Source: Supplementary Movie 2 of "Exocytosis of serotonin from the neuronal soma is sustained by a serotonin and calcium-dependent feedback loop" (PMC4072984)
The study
The authors stimulate single cultured Retzius neurons (serotonergic, soma 60–80 µm) of the leech Hirudo verbana with trains of 10 action potentials at 1 or 20 Hz, and image intracellular calcium and exocytosis from the soma.

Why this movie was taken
It is the 1-Hz condition, to be compared with a 20-Hz train in the same neuron. The neuron was injected with the calcium dye Fluo-4 (brighter when calcium rises) and imaged at the soma equator every 100 ms. One panel: a 3D surface plot, not a direct picture of the cell. The floor is image position (44.9 by 47.9 µm); height (axis 0.1–0.2) and colour show the relative change in fluorescence. Ten impulses were given at 1 Hz from time 0, over 10 s. The yellow clock reads 00:09 s in the first usable frame and 00:12 s in the last; whether the file covers the whole train is unsure. The plot does not label cell edge or centre.

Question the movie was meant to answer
Does calcium in the soma change with a 1-Hz train, and if so when, where and how much?

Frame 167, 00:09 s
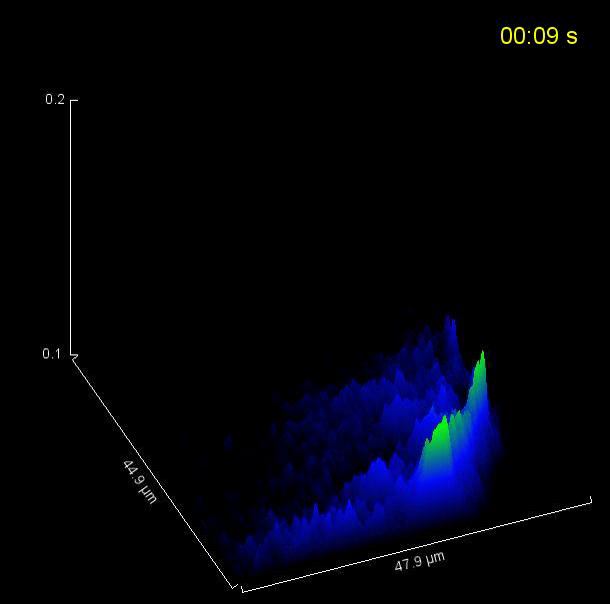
The system is the soma of a single cultured Retzius neuron, a serotonergic cell that releases transmitter from its cell body as well as its terminals. From other work, its somatic vesicles cluster away from the plasma membrane, and calcium enters through L-type channels at each action potential [PMC4455765, PMC8836226]. Buffers, pumps, the endoplasmic reticulum and mitochondria then limit how far that calcium spreads. During rapid firing, calcium transients sum and recruit release from the endoplasmic reticulum, helping bring vesicles to the membrane. At 1 Hz the cell has about a second to recover, so the test is whether calcium builds up, and whether it reaches the interior.

The neuron has probably just fired the tenth impulse, and this is the peak of its response. About a third of a second ago the soma lay at the display floor, as it did before the train. Fluo-4 then rose first as a narrow ridge with two peaks, and within 0.2 s the interior signal became the widest of the train, reaching roughly 25 µm from the ridge. The ridge lies on the arc that earlier impulses raised and on the soma rim in the 20-Hz plot, so it is probably calcium entering at the margin. The interior rise could be inward spread, but buffered diffusion seems too slow for that distance; release inside, light from membrane above and below, or later crossing of the 0.1 floor could contribute.

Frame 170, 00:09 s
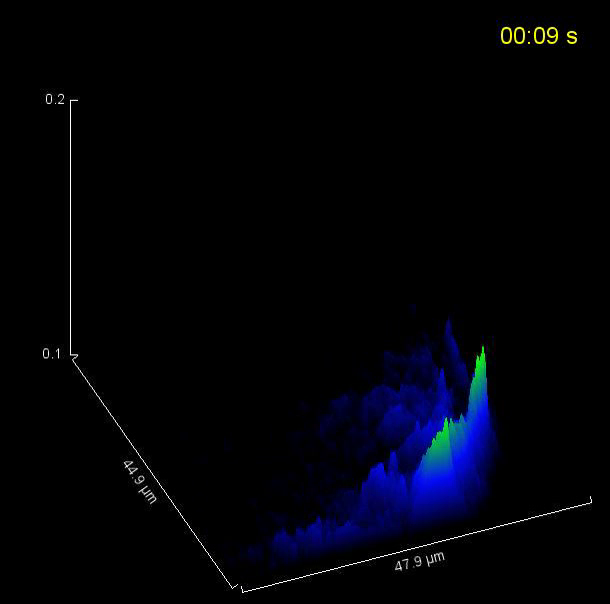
The soma begins clearing the calcium of its last impulse, and the diffuse signal goes first. In one step of about 0.2 s the area of Fluo-4 signal above the floor shrinks by about a third, and the part deepest inside by about half, while both marginal peaks stay within about 2% of the axis span. A uniform drop in illumination should have lowered the peaks too. A fall this large, in the direction taken after earlier impulses, fits recovery rather than noise: buffers, the endoplasmic reticulum, mitochondria and membrane pumps bind or remove calcium faster than it enters.

The ridge's persistence is harder to interpret. L-type channels close soon after repolarization [PMC4455765], and diffusion should blunt so narrow a gradient within fractions of a second. Strong local buffering, or release from endoplasmic reticulum under the membrane, could sustain it; slight movement of the cell edge could add to its height but would not explain why it rose with the impulse. The interior signal is already retreating and no new impulse response is evident.

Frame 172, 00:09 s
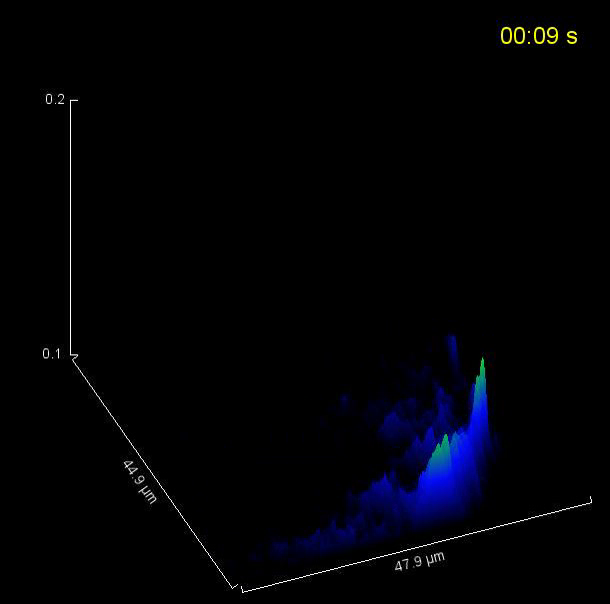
The soma now appears to be removing calcium at its margin as well as inside. Both Fluo-4 peaks sink slightly, by roughly 5% of the axis span, while the visible area shrinks by a further two-fifths and the signal deepest inside by more than half. Similar falls followed earlier impulses and were reversed by the next one, so recovery between impulses explains this better than noise or a lasting loss of brightness. Calcium spreading inward from the margin should now be feeding the interior, but both fall and the ridge does not broaden, so binding and uptake by buffers, endoplasmic reticulum and mitochondria, plus extrusion, probably outweigh inward spread in this plane.

Interior signal that disappears may only have fallen below the 0.1 floor, which need not mean rest. No new calcium entry is evident.

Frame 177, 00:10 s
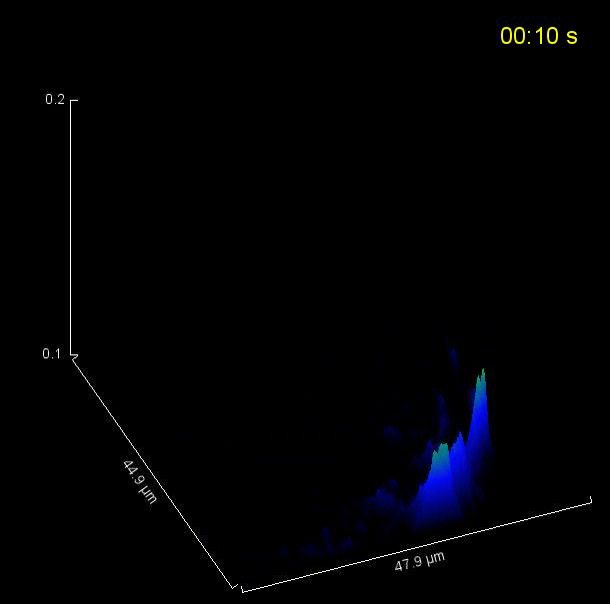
The soma keeps recovering, with calcium falling more clearly in the weak, diffuse signal than at the margin. Fluo-4 signal fades stepwise across the presumed interior and along the stretch leading away from the ridge, while the shorter peak ends about 3% of the axis span lower. The taller peak drops by about 7% and regains about 3%, but that rebound is too small and isolated to count as new calcium entry. This continued decline fits uptake and extrusion outlasting entry; no inward spread is visible in this interval.

The contrast between margin and interior needs caution: a small fall everywhere could push weak signal below the 0.1 floor and leave the peaks standing, so it does not show faster clearance inside. Dye bleaching is an unlikely cause, because signal lost this quickly after earlier impulses came back with the next one.

The clock has reached 10 s, when an eleventh impulse would be due, and no rise appears, so the neuron is past the last response of its train. Strong local buffering or release from stores near the membrane could explain why the ridge persists.

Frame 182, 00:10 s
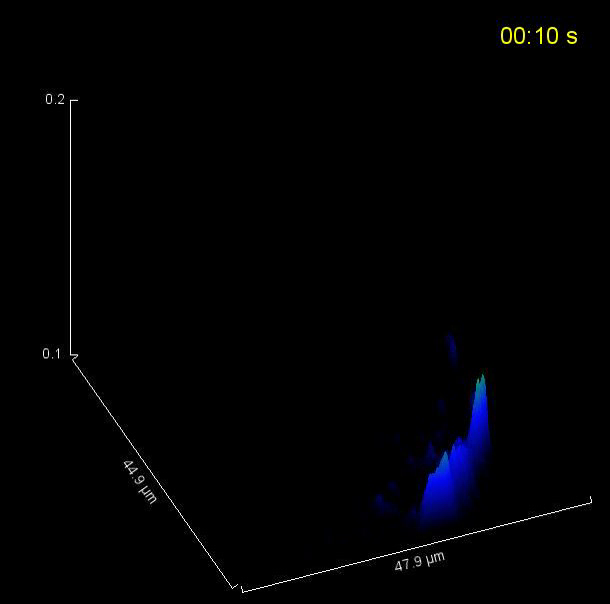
The soma goes on lowering its calcium, and the fall now reaches the marginal ridge more clearly. The weak Fluo-4 stretch leading away from the ridge drops almost entirely below the display floor, the presumed interior thins further, and the shorter peak loses its broad top and ends about 3% of the axis span lower. The taller peak falls less, about 2%, close to its own flicker, so I would not claim that clearance differs along the margin.

Because the ridge shrinks without broadening or feeding a rise inside, extrusion across the membrane and uptake by the endoplasmic reticulum and mitochondria probably still exceed any entry and inward spread. The ridge rose with the last impulse and now declines along with the interior, so it is not purely a fixed edge artefact, though slight edge movement could still alter its height. No new calcium entry is visible.

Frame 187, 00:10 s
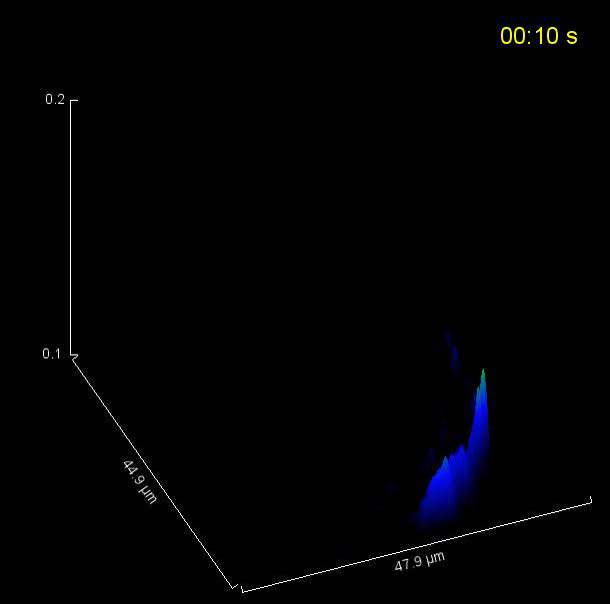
The soma is still clearing calcium, but the change is now small and mostly in the interior. The remaining scattered Fluo-4 signal across the presumed interior thins until little stays above the display floor, consistent with uptake and extrusion bringing the bulk cytoplasm closer to rest.

The margin shows no clear trend. The shorter peak ends about 2% of the axis span lower after briefly broadening at its top, while the taller peak rises by a similar amount as its shoulder drops. These opposed changes are within flicker, so they do not show a new calcium entry. The taller peak's small fall in my last note has now reversed, so it should not count as evidence of clearance there.

The ridge has now outlasted the response to the preceding impulse, which left almost nothing above the floor about 0.8 s after its peak; this one still stands after about 1.3 s. A narrow peak lasting this long would need a continuing local source, such as endoplasmic reticulum near the membrane, or slow local removal. A slight shift of the cell edge during the tail remains possible.

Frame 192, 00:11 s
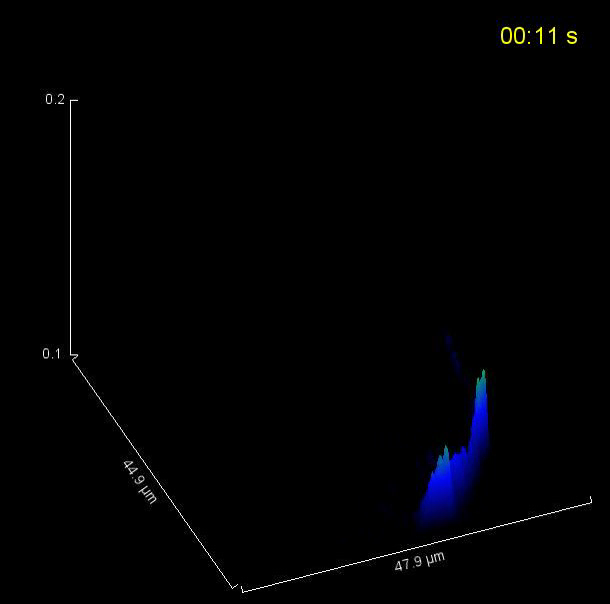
The soma's interior stays near or below the display floor, while one spot on its margin regains Fluo-4 signal. The shorter peak climbs in two successive steps by about 5% of the axis span, more than its recent flicker. The taller peak's tip holds its height as its shoulder fills in, and the ridge between the peaks dips slightly.

An action potential would be expected to open calcium channels around much of the membrane and raise the margin together, so this patchy change does not look like an impulse response. A small local entry or release from endoplasmic reticulum near the membrane is possible, but slight movement of the cell edge or pixel noise fits about as well.

The rise roughly cancels the shorter peak's last two falls, so I would no longer count those as evidence of clearance at the margin. Interior signal gains nothing lasting, so this plane shows no inward spread or accumulation.

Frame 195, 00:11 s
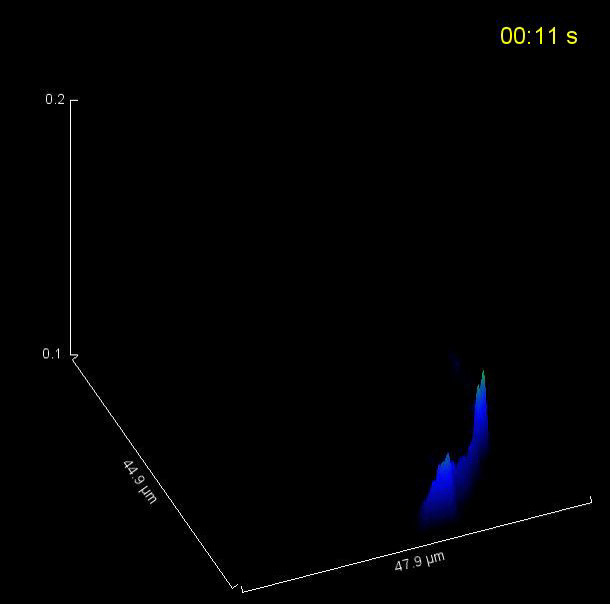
The soma loses most of the small local gain it had just made at its margin, and its overall calcium signal resumes a slow decline. The shorter Fluo-4 peak falls by about 3% of the axis span, the ridge between the peaks sinks by a similar amount for a second time, and the taller peak loses its shoulder while its tip holds. The last interior traces and part of the weak signal further round the margin also drop below the display floor.

Because the shorter peak's rise reversed so quickly without raising its neighbours or the interior, it was probably flicker or slight edge movement; a brief local calcium release cleared by buffers and pumps is possible but not needed. The broader fall fits continued uptake and extrusion. The taller tip holds while its flanks shrink, which could mean a small spot of local release or slow removal, or slight edge movement sharpening the peak. No impulse-like entry or inward spread is visible.

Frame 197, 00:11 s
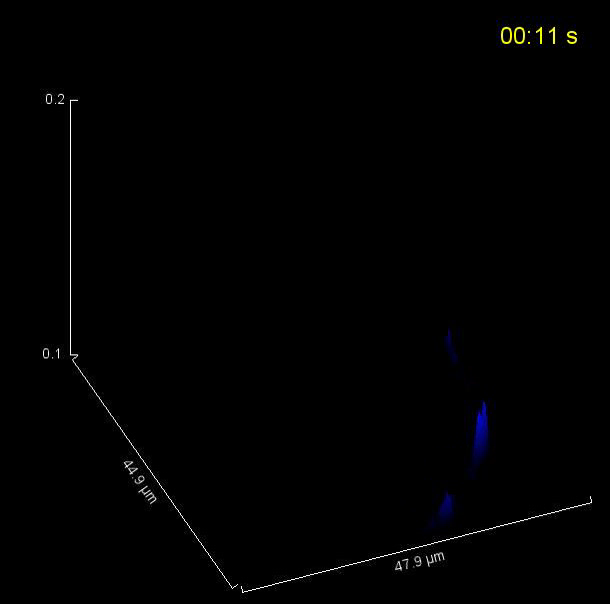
The soma's marginal signal now falls faster than at any point since the last impulse, leaving little Fluo-4 elevation above the display floor. The taller peak loses about 13% of the axis span and the shorter about 15–18%, several times their recent flicker, and the ridge between them drops out. The interior stays below the floor, so this interval shows no visible inward spread.

Loss of a local calcium source, followed by diffusion, buffering and extrusion, could flatten so narrow a gradient quickly. However, L-type channels close soon after repolarization [PMC4455765], so the end of the train alone would not explain a step about two seconds after the last response began. The weak signal further round the margin rises slightly as both peaks fall, which argues against a purely uniform dimming and fits a small shift of the cell edge or focus.

The taller tip's steadiness has ended. The abrupt, uneven drop suggests that movement or focus shapes this late part of the signal, although the ridge itself rose with an impulse. No impulse-like rise is visible.

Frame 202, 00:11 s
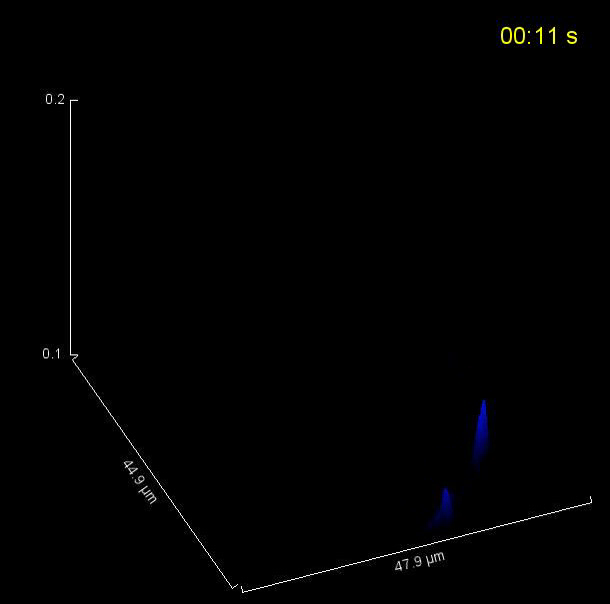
The soma ends this interval with its marginal calcium signal still low and no visible interior signal, so the marked fall I described last has largely held. The taller Fluo-4 peak regains about 6–7% of the axis span and the ridge between the peaks briefly reappears, but both gains are almost entirely lost at once. The taller peak finishes about where it started and the shorter only about 2–3% higher, within flicker.

The weak signal further round the margin fades in steps below the display floor, which fits continued uptake and extrusion. Its slight rise in my last note has reversed, so it is weak evidence against overall dimming; that it faded while the taller peak briefly rose still fits small movement of the cell edge. That brief rebound, about half the preceding fall, also shows that marginal flicker is larger than I assumed.

No sustained calcium entry, inward spread or accumulation is visible, though signal below 0.1 is hidden.

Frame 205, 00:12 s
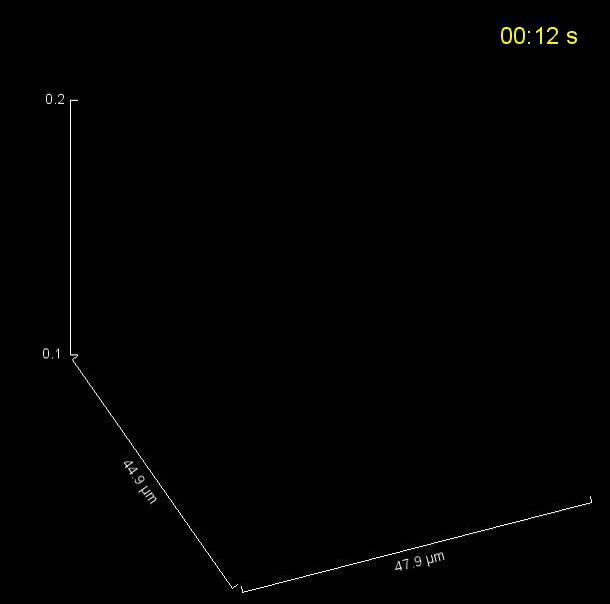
The soma's last visible calcium signal sinks below the display floor at 12 s, about 2.5 s after the last response peaked. Both marginal Fluo-4 peaks, roughly 25% and 15% of the axis span high, vanish together with every faint trace around them. The plot now looks as it did before the first impulse. A taller peak of similar height also fell almost to the floor in one step just before the tenth response, then rose again, so a sudden disappearance can belong to normal decay or flicker in a signal near threshold. Buffers, pumps and diffusion probably brought the margin below 0.1, although movement or a brightness change could have sharpened the last step. The floor hides whether calcium has fully returned to rest.

Since the tenth impulse, the neuron has shown a marginal rise, a brief wider interior signal, loss of that interior signal within about a second and a slower, flickering loss at the margin. Recovery therefore ends below 0.1, but this last marginal tail lasted longer than the gap between impulses at 1 Hz.

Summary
In a Retzius neuron soma, action potentials open L-type calcium channels, and buffers, endoplasmic reticulum, mitochondria and membrane pumps then bind or remove the calcium. The file covers this balance from rest to recovery. Before time 0 no Fluo-4 change exceeds the 0.1 floor. From 0 to 9 s a transient appears in each of ten clock seconds, mainly along one arc. That arc coincides with the soma rim in the 20-Hz movie of the same neuron, so it is the cell margin. Early responses stay there; from 4 s some also show in the interior, with the tallest margin at 7 s and the widest interior signal at 9 s. After the tenth impulse, interior signal drops out within about a second, while two marginal peaks fall, flicker, drop by 13–18% of the axis span near 11.5 s and vanish at 12 s. Nothing then exceeds 0.1 through 17 s.

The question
Yes: calcium-dependent signal rises with the 1-Hz train, about once per impulse, first and most strongly at the margin. Peaks stay well below 0.2. Amplitude is irregular, small at 0, 1, 3 and 5 s and large at 4, 6, 7, 8 and 9 s. Later responses tend to be larger, but most fall near or below the floor before the next, so there is no steady staircase. The clearest exception is the 7-s response, still visible when the next begins. Interior signal is therefore visible but brief. At 20 Hz, the whole plane, including the interior, rises within about half a second towards the upper part of a 0–0.4 scale. Published work likewise finds resolved 1-Hz transients and summation at 20 Hz [PMC8836226]; at 1 Hz it reports no summation, no calcium-induced release and no exocytosis [PMC4455765]. This movie does not report those last two. Its 0.1 floor also hides rest and small residual accumulation.

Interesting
First, the last marginal signal lasts about 2.5 s, although the preceding response faded within about 0.8 s of its peak. Release from endoplasmic reticulum near the membrane or slow local removal could sustain it, but its abrupt, uneven fall also fits movement or focus change. Confidence in the long tail is high; in its cause, low. A calcium-insensitive dye imaged alongside Fluo-4, with and without ryanodine, would separate these.

Second, response size varies several-fold at a constant rate, and small marginal rises appear between some impulses. Variable calcium entry, local release or flicker around the floor could explain this. Confidence in the variation is moderate, because the floor exaggerates it. Voltage recording with plots starting at zero would test it.

Third, after the tenth impulse the interior signal reaches about 25 µm from the ridge within 0.2 s, probably too fast for buffered diffusion alone. Light from membrane above and below, internal release or threshold crossing could contribute. Confidence in inward spread is low; confocal line scans with stores blocked would test it. The 20-Hz movie also shows a late, weak marginal rise, attributed in other work to released serotonin acting on autoreceptors [PMC8836226]; the higher floor here could hide one like it.

